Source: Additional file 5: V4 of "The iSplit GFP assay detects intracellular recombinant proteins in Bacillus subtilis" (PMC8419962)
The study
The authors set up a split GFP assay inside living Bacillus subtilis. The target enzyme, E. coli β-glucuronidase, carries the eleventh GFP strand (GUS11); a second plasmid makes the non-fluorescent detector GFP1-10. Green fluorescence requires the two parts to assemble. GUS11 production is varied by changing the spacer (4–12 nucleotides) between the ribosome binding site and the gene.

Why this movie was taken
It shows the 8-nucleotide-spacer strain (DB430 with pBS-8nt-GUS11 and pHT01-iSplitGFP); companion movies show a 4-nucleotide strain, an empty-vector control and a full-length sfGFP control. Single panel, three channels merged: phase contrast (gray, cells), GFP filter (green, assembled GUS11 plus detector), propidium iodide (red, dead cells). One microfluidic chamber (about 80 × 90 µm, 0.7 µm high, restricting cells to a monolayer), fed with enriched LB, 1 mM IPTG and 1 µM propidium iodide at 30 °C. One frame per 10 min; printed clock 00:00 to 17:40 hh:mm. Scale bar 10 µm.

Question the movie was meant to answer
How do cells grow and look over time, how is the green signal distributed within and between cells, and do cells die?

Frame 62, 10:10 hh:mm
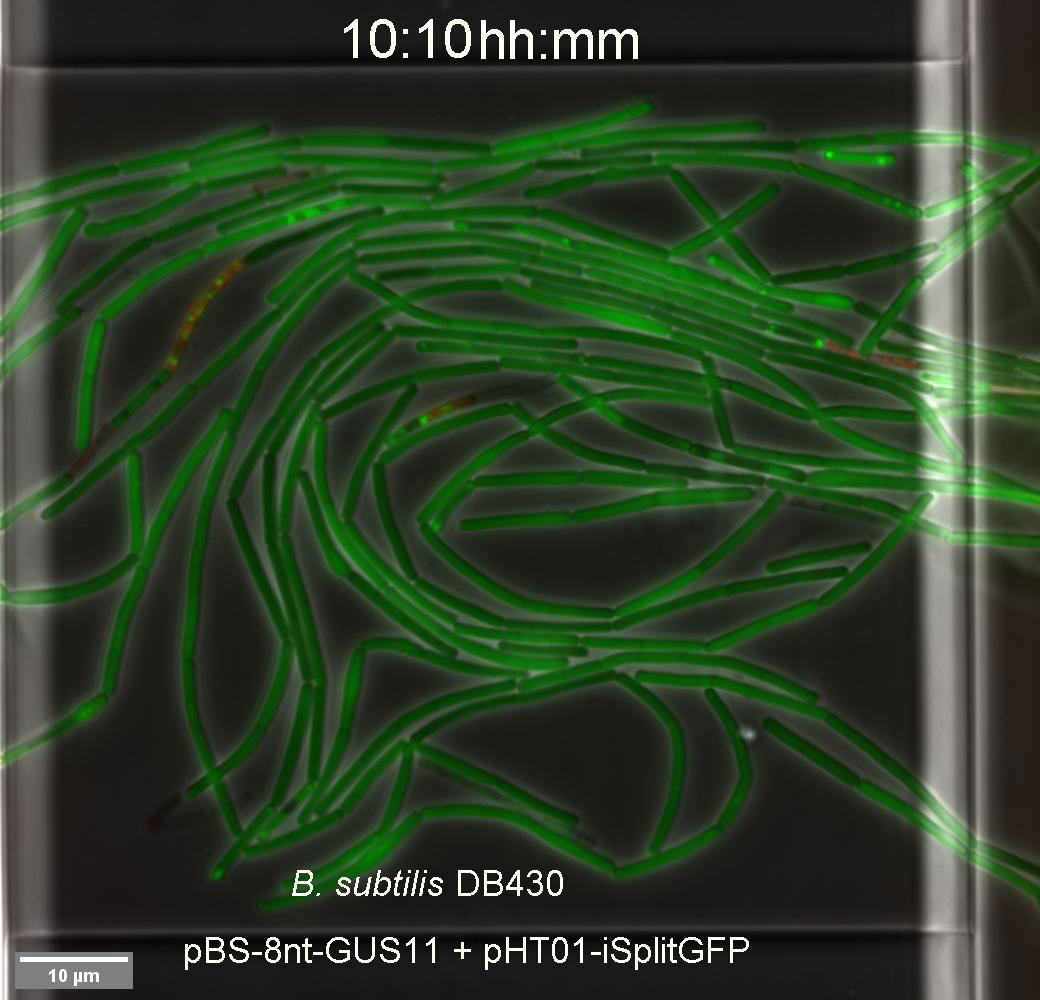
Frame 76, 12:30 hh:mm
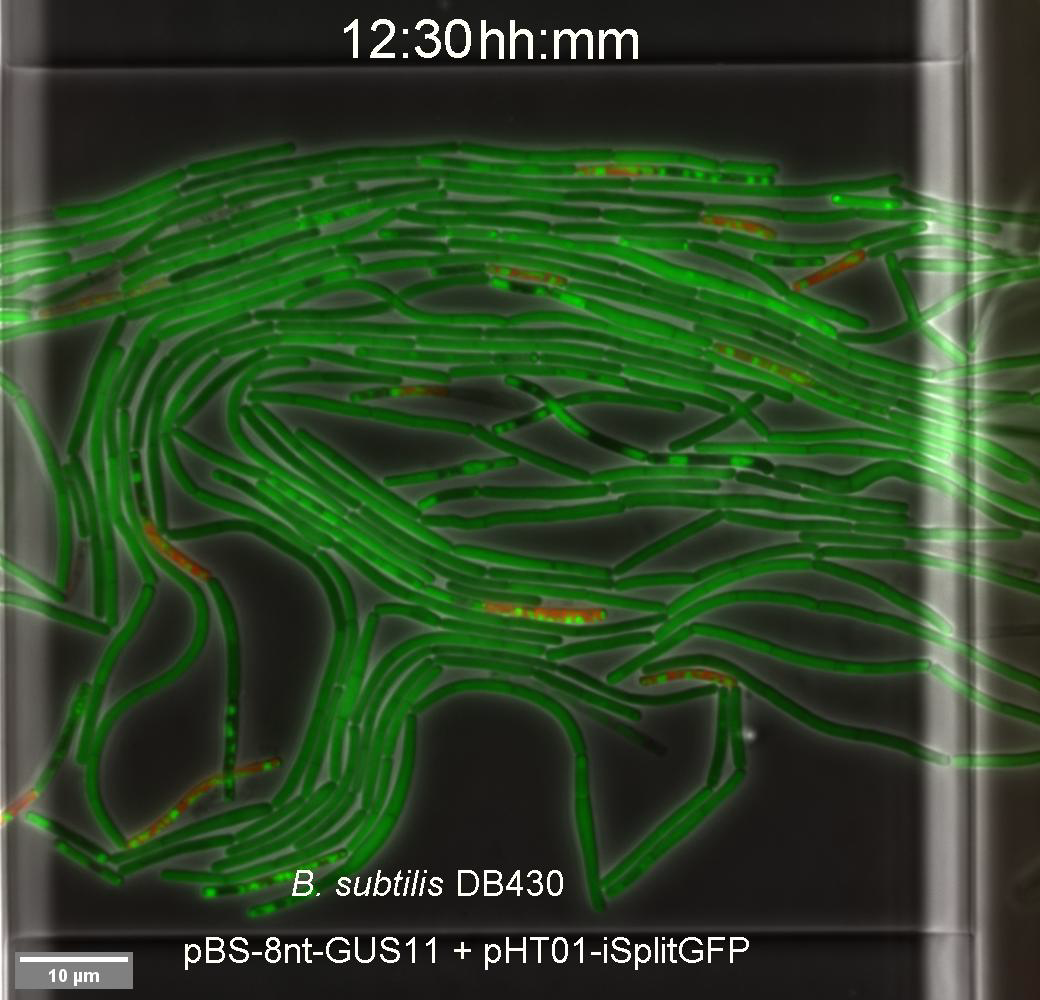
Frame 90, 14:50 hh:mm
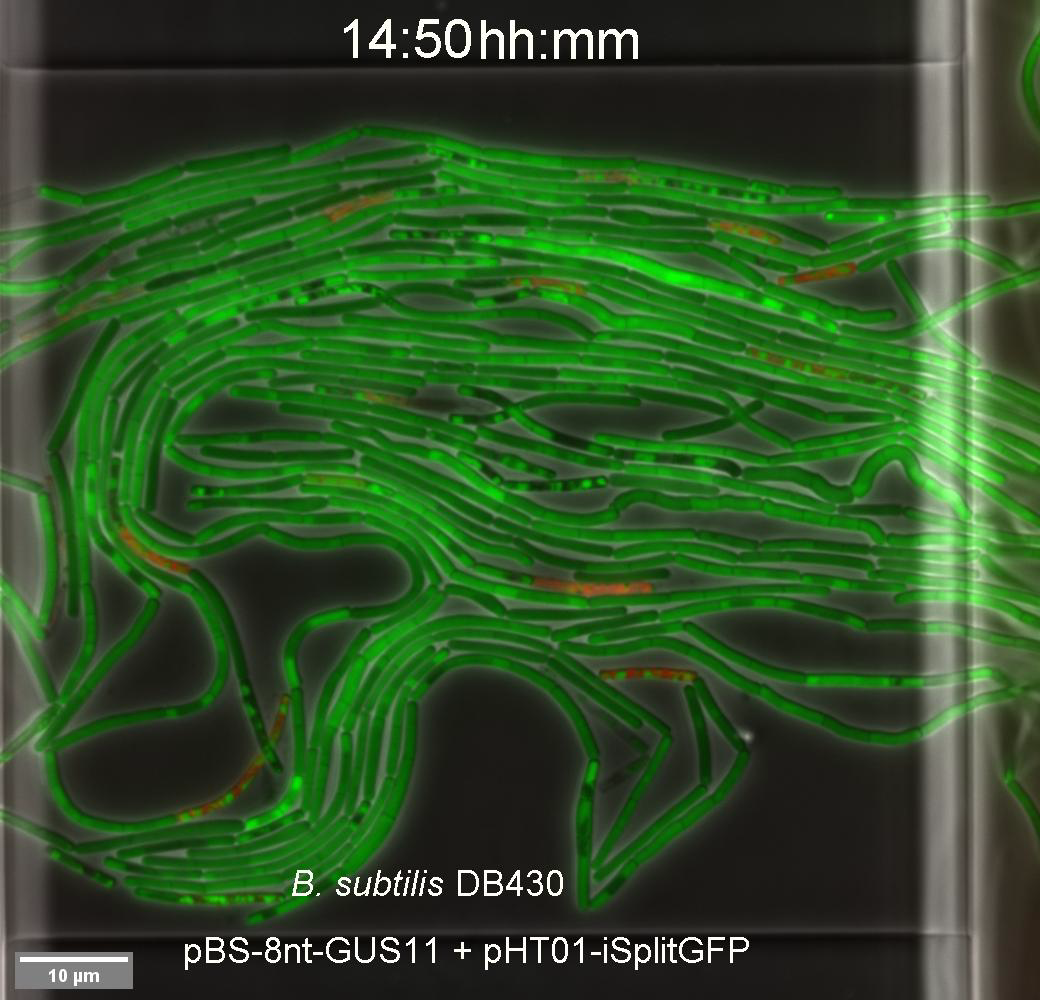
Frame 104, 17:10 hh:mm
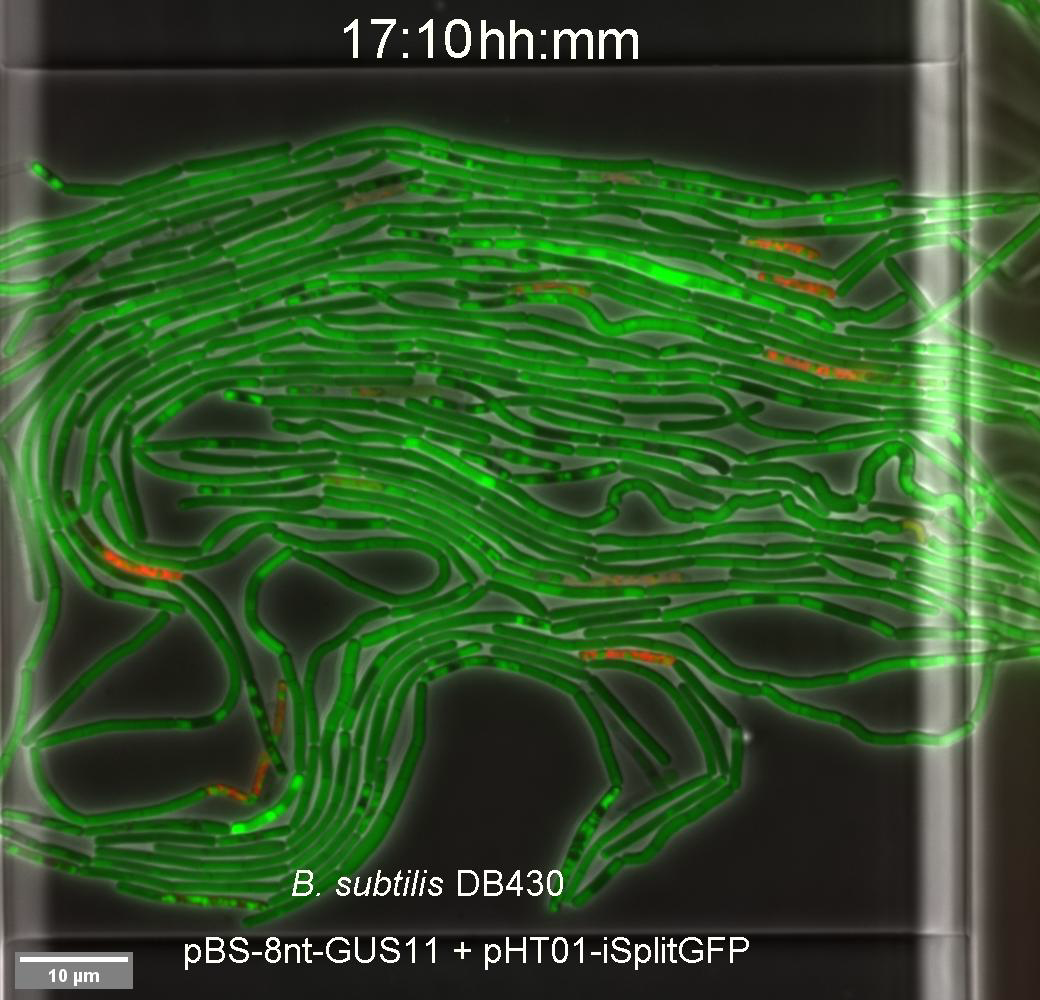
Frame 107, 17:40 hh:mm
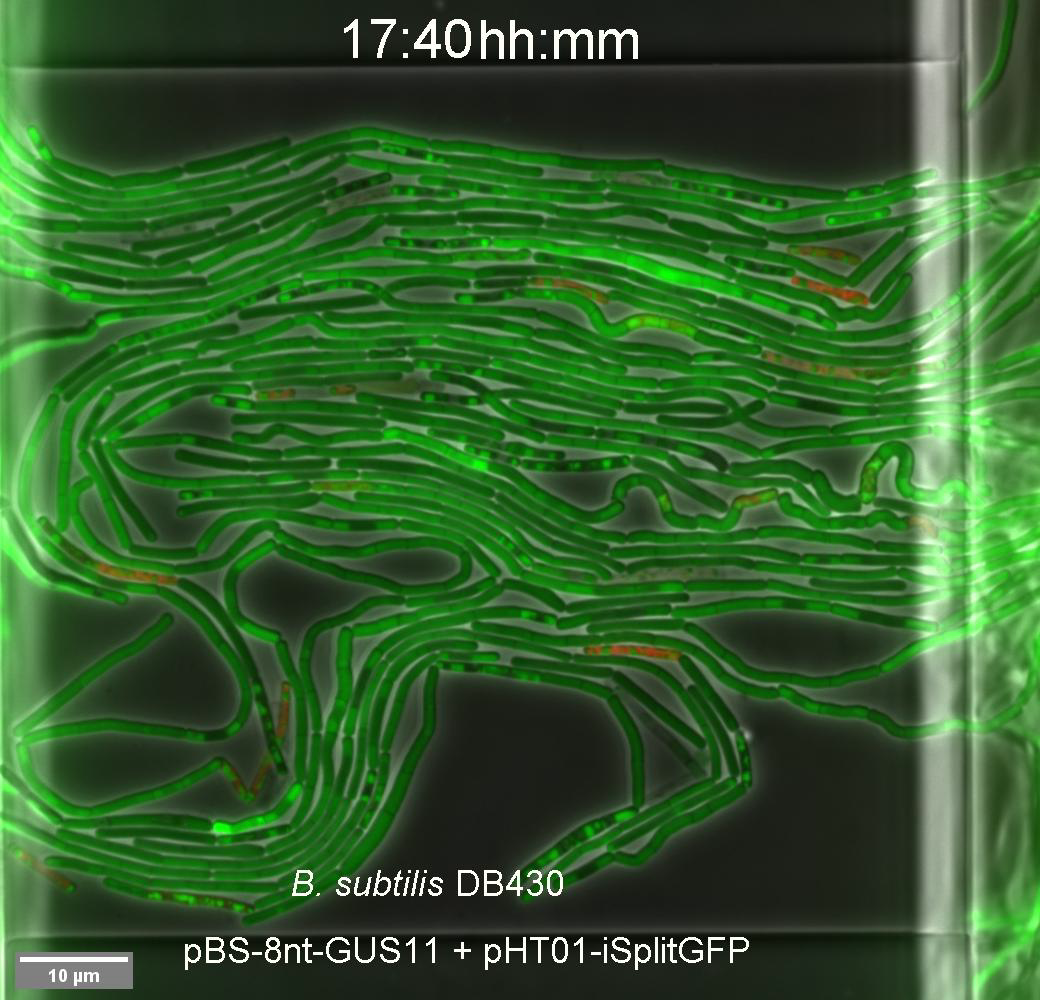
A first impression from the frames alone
Even GFP breaks abruptly into width-filling blocks and dark gaps, and some of these cells exclude propidium iodide for hours. Frames: cells filled evenly with GFP become a row of cell-wide bright blocks separated by dark gaps. In places this takes one 10 min interval (10:50-11:00 near the outlet, 17:20-17:30 at the hinge). The central chain then holds nearly the same pattern for hours without propidium iodide. These blocks differ from the small compact foci seen from 06:10-06:40. Inference: the switch looks more like a state change than steady inclusion growth. A drop in membrane potential or ATP, turgor loss, nucleoid expansion or compaction, or condensation of a supersaturated protein could cause it. The dark gaps also mean that little mobile complex remains there, although the envelope still excludes dye.

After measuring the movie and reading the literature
One bacterium shrank as green bands appeared
In slow-growing Bacillus, an evenly spread green enzyme sorts into bright blocks and dark gaps, gradually in some cells and suddenly in others; in the one cell whose length was measured, this came with about 10% shortening in 10 minutes and almost no change in total green signal.

The tests that would name a cause (nucleoid stain, voltage or ATP dye, photobleaching, faster frames) cannot be run on these movies. Length was measured across the switch in one cell only, and sfGFP cells were not searched for shrinkage. What follows is what can be seen.

The first reader's pattern is real but mixes several kinds of event. In the central chain of the 8-nt strain, green signal gathers into cell-wide blocks separated by dark gaps. Contrast doubles, but over 40-60 minutes, and the chain is already uneven when first seen at 10:10. In one of its two cells the mean also rises by a quarter, so signal is added as well as moved. That cell stays without a rise in propidium iodide for about six hours, although its bands weaken. The right-hand arch cell becomes mottled at 17:10-17:20 and turns red almost at once; a lower crossing chain also reddens soon after banding. Those are deaths. Some late dark segments are simply dim compartments.

Sudden cases exist: three of five inspected by eye, but only one of four by traced profile. In the lower chain the gaps did not darken in the first step. The clear case is in the 4-nt movie. A long cell is even for five frames, then banded in the next. In that interval it shortens from 253-258 to 228 pixels, its mean green rises 17%, and its total changes by about 5%. A neighbour keeps its length. The ends were placed by signal and hinge, not by a membrane stain.

Bands are rare in both GUS11 movies (at most 0.35% of tested PI-negative pixels) and at baseline in the single full-length sfGFP movie (at most 0.03%). With one chamber per strain, this is a consistent but small comparison. Growth slowing fits the 4-nt event better than the central chain.

Two readings remain about equally likely. One is a sudden partial collapse of the cell, with the large complex then separating from part of the cytoplasm. The other is ordinary aggregation of GUS11, confined by nucleoids, which suits the gradual cells. Anticorrelation of dye and green cannot identify the gaps as DNA, because dead sfGFP cells show it too.

The source paper reports the spots, contrasts them with sfGFP and suggests aggregates; Fig. 6C,D shows them. The nearest opened paper, PMC10536567, shows nucleoid-excluded aggregates in this species. What is left is one cell that banded and shortened together, and one that kept bands for hours without dye.

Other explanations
(1) Ordinary GUS11 aggregation confined by nucleoids (the authors' aggregate reading plus known nucleoid exclusion). For: GUS11-specific, coarsening, gradual W and E (2 of 4 traced), rising E mean. Against: does not by itself predict the one-step banding with shortening of the 4-nt cell. Probability about 0.4.
(2) Early death with delayed PI. For: 2 banded cells redden within 20-40 min; late R-B drift in the 4-nt cell; shrinkage could be a first step of dying. Against: E shows no R-B rise for about 6 h. About 0.15, and it can overlap with the best explanation.
(3) Septa between bright and dim cells. For: such compartments exist in late chains; septa in W/E are not excluded at every gap. Against: an even cell becomes many small blocks in 10 min and blocks later merge. Under 0.05 for the 4-nt cell.
(4) Display, focus or compression artefact. Against: neighbour stable at the same frames, present in a second movie. Under 0.02.
(5) Glycogen-like polymer excluding protein, as in E. coli. Against: there free GFP is excluded too; here sfGFP stays even. Under 0.05.

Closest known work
Nearest opened: PMC10536567 (passages). B. subtilis, inducible GFP-cI78 aggregates follow nucleoid occlusion; soluble versions are even. Same: species, soluble control even, exclusion by nucleoid. Differs: compact foci, no sudden whole-cell banding or shortening in the passages read. What is left as new: banding within one interval together with shortening and nearly unchanged total green (1 cell), and bands persisting about 6 h without PI rise (1 cell).
PMC8419962 (source, opened): same spots and Fig. 6 pattern, no dynamics.
PMC5966378 (opened, passages): E. coli large dynamic complexes confined by the nucleoid at poles.
PMC12706056 (opened, passages): E. coli protein reorganisation in transition phase via glycogen; free GFP affected too.
PMC7298701 and PMC13386906: title/abstract only. Eight searches of titles and abstracts are not exhaustive.

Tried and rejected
PI-green anticorrelation as proof that gaps are DNA: median -0.13 (main), -0.41 (4-nt), but -0.68 in sfGFP, so not specific. Traces discarded: 4-nt cell after frame 79 in a check, E frame 70 in a check (path jumped), the PI-positive reference in a check (missed the red cell). First 4-nt frame 70 in a check is also a bad trace (length 152). PI-positive area by a fixed cutoff in the 4-nt movie climbs to 12.5%, probably partly a red drift, so its late gap index is conservative. Lower-chain tip retraction at 67-68 suggests shortening but cell ends were not measured. Claim withdrawn: that cells had 'largely stopped' at the central-chain event.

